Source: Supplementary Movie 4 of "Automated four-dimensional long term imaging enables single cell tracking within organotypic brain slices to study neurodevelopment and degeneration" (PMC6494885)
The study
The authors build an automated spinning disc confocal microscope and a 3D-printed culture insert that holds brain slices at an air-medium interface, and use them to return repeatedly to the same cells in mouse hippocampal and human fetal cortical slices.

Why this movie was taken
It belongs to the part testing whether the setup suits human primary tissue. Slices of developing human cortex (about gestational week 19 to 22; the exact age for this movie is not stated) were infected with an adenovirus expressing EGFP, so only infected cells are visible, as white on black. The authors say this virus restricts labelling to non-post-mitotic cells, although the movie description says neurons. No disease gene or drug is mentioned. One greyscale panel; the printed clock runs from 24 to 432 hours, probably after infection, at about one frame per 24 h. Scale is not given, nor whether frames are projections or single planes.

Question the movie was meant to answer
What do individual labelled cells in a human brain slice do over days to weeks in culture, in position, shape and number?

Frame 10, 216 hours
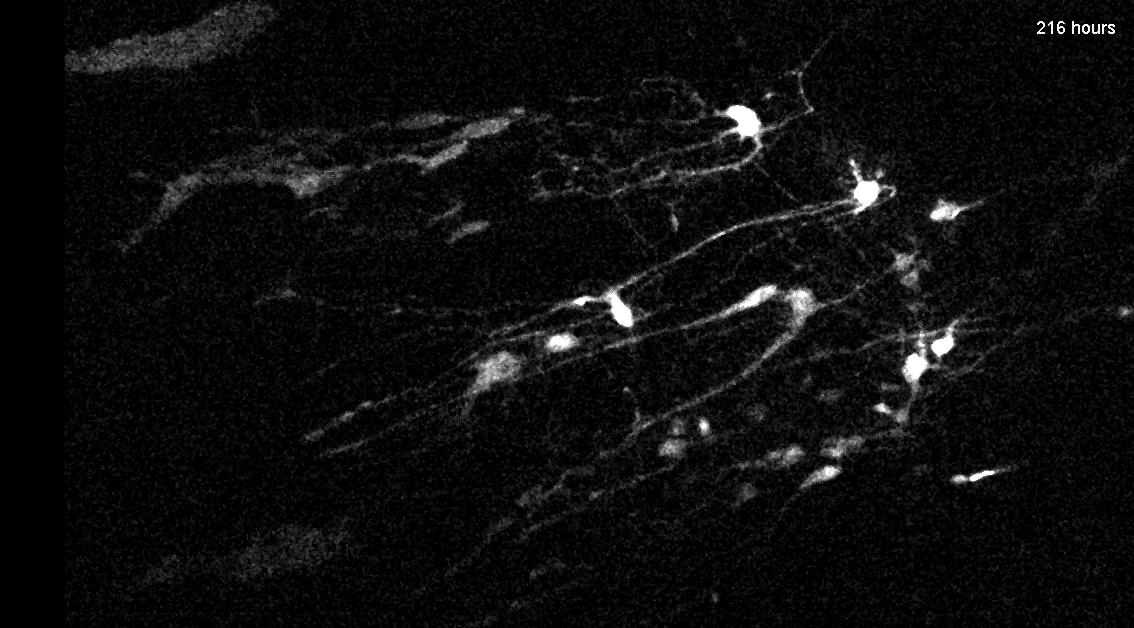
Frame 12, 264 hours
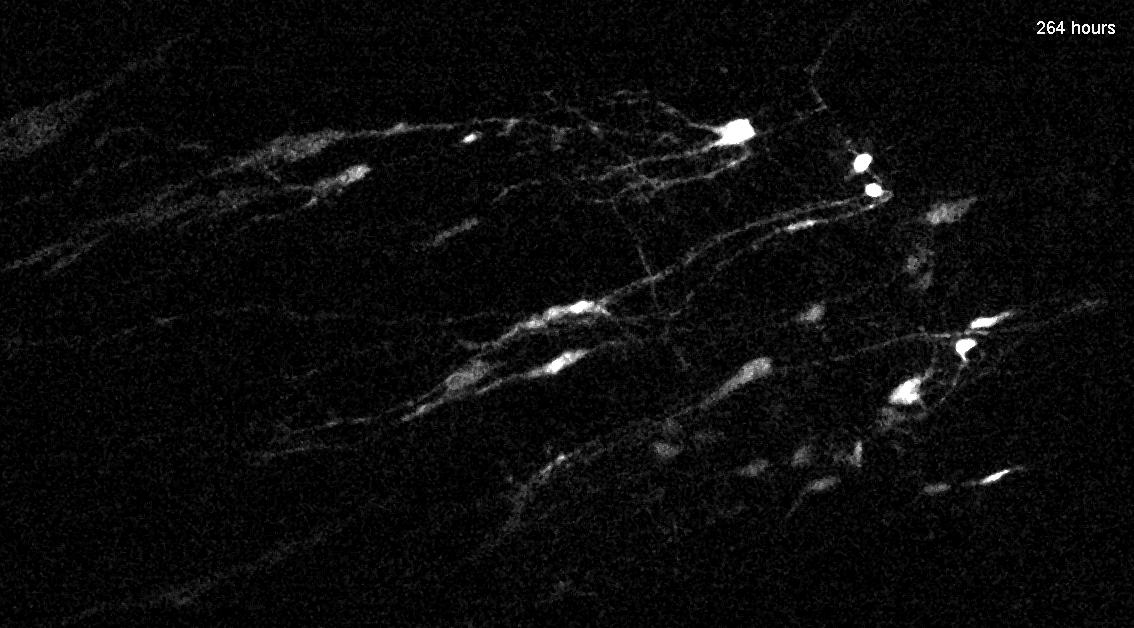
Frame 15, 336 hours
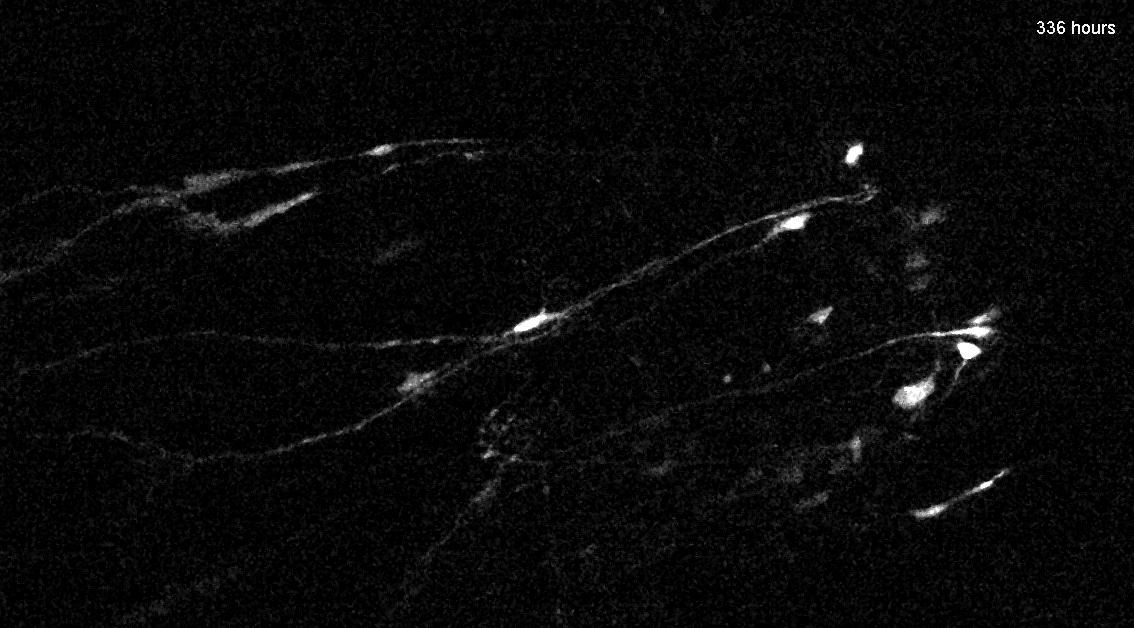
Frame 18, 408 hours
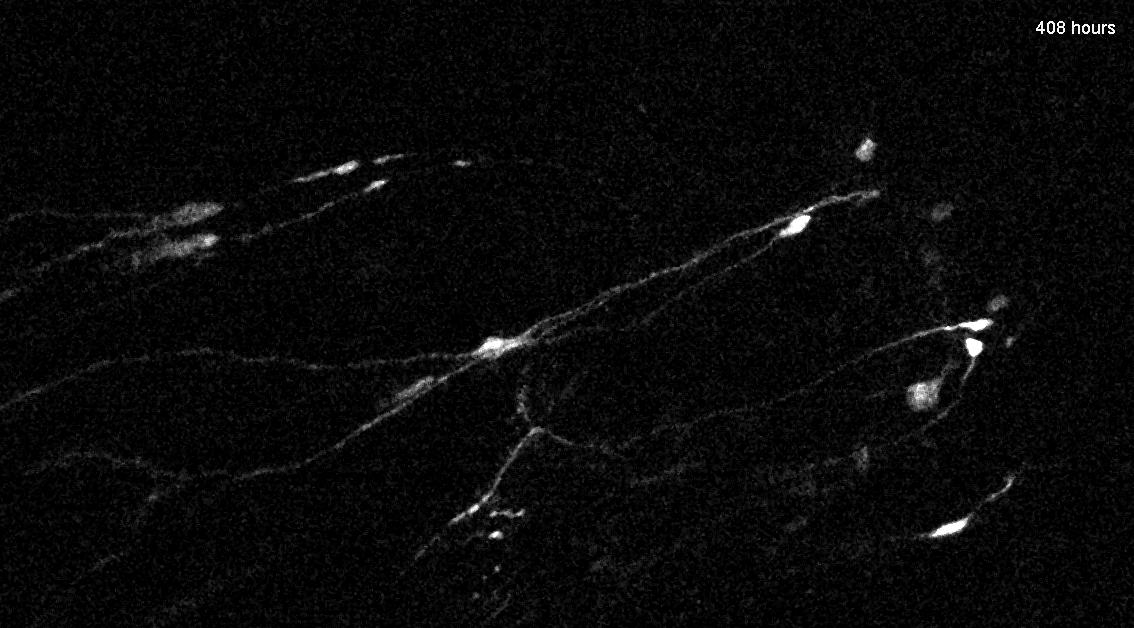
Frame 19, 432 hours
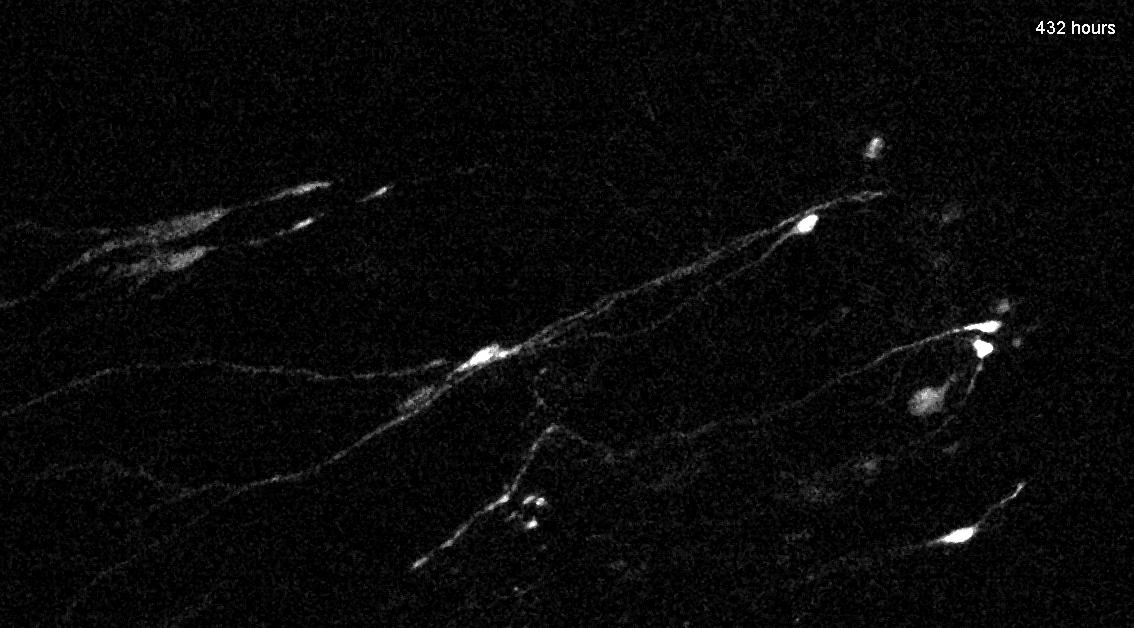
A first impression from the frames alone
A long path persists, and its distal fork stays structured, after the soma on that path disappears. Seen: in frames 12 and 13 a thin process from the deep bright pair runs into an elongated soma, whose outward process leads toward a fuzzy ending. The soma becomes two-lobed, then two dim bodies and two dots by frame 15, and is gone by frame 16. Yet a continuous thin process follows nearly the same line through frame 19, is brighter near the deep pair, and joins the forked ending, which keeps a bright tip for days. Inference: a surviving deep cell may have grown a process along the dying cell's corridor and reached beyond it, or the two processes were bundled all along and the survivor is now exposed. An orphaned process surviving without its soma is less likely over this time but would be striking. The notes describe the fork without identifying its owner.

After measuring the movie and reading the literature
A neighbour's fibre outlasts a dying cell
In one slice of developing human brain, one cell body lying beside a long thin fibre breaks up and vanishes while the fibre stays for at least four more days; measurement suggests the fibre belongs to a surviving neighbour and already ran alongside the dying cell.

Who owns each process, and at what depth, cannot be tested in this movie; that limits everything below. It is one event in one slice.

Long, thin processes scaffold the developing human cortex, so a process that outlived its own cell body would be striking. The first reader saw a soma on a long path vanish while the path and its forked ending stayed, and offered bundling or growth along a corridor, with an orphaned process as less likely.

The event is real. The soma is two-lobed at 288 h, two dim bodies at 312 h, two round dots at 336 h, then nothing. A thin line remains to 432 h, 11-21 grey levels above its flanks where the soma had been, against mostly 3-7 in empty strips, though some strips read higher. The lower fork halves as the soma breaks up (2810 to 1393 bright pixels) and then recovers to 2156, reshaping daily.

But the soma was beside the line, not on it. The dots lie 15-19 px to one side, where the soma had been, and at 312 h line and body are separate peaks. Outward of the soma, two lines 7-12 px apart are resolved in 10 of 12 windows before the soma fades and in 1 of 12 afterwards; faint wider second peaks remain in 5 of those 12. Near the deep pair the line's contrast rises from 31 to 73 while a nearby soma stays flat. The simplest reading is two processes already running together, one of which is lost with its cell. A second elongated soma lost in this movie also had a separate line beside it, by eye, though that line is faint in two later frames.

The upper tufted cell gives one comparison for orphan survival: its arbor falls from 4132 to 138 bright pixels in 48 h after soma loss. It looks like a different cell type, and the frame is dimmer overall, so this is supportive only.

How the two processes came together is open. Only one line is resolved beyond their meeting point at 192-216 h, so the deep cell may have grown along the other one; unresolved fibres would look the same.

The paper reports cells riding outer radial glial processes, and Fig. 5e and Movie 5 show parallel processes, but I found no mention of this event; Supplementary Fig. 4 shows only gross slice health. The nearest work has a human radial glia daughter growing its fibre along its sister's. I rate this a modest single example of neighbouring fibres in which one partner is lost.

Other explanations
1. (Subset of the above, about 15% overall) The deep cell had grown along the doomed cell's process before the death: only one line is resolved at 240-300 px in frames 9-11, two further out by frame 11. Two fibres too close to resolve look the same. 
2. The soma moved away along the fibre, not died (about 10%): cells do ride fibres here; against, it dims and splits in place and leaves dots, as 1 other elongated soma does. 
3. Growth into the corridor only after death (about 5%): the fork's fall and recovery fits; against, the pair of lines before death and the line crossing the soma site in frames 14-15. 
4. Orphan process (about 5%): against, continuity with bright deep somata and the upper tufted cell (n = 1), whose arbor falls from 4132 to 756 to 138 bright pixels in 48 h. Limits: it looks like a different cell type, frame 14 is dimmer overall (19369 to 8372 bright pixels), and a more distal beaded line to its left persists, probably owned by other somata there. 
5. Focus or depth change (about 5%): against, the nearby deep soma keeps its size (1468, 1269, 1151, 1132 pixels in frames 13-16); not excludable without z.

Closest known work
PMC5290330 (opened, passages) is nearest: after a human radial glia division one daughter keeps the basal fibre and the other grows its own "using the basal fibre of the sister cell as a guide". Same: two processes sharing one route in human fetal cortex. Different: first trimester, after mitosis, no death of the partner; kinship is unknown here. PMC6494885 (source, opened): oRG process as a scaffold for moving cells; nothing found on a fibre outlasting a soma beside it. PMC7822038 (opened by keyword only; no passage on degeneration, bundling or regrowth): review of the basal process as a guide for neurons. PMC7467727 (not opened; abstract only): oRG morphology. What is left as new is a single example in which one of two apparently bundled partners is lost and the other stays. Five searches found no report of that; the search is limited.

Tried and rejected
Line running through the soma: rejected by straightened profiles and dot offsets. Drift: frames registered first. Global gain as the cause of proximal brightening: nearby soma flat over the same frames. Noise: same tracker in displaced strips; contaminated bins recognised. Wide 40-px windows missed most line pairs; 25-px windows were chosen afterwards and resolved them, so that count is post hoc. Whole-fork brightness was dropped because the box includes another fibre. A claim that the fork never fades was dropped: it halves, then recovers. Mouse Movies 2-3 and instrument Movie 1 were not opened (different tissue).

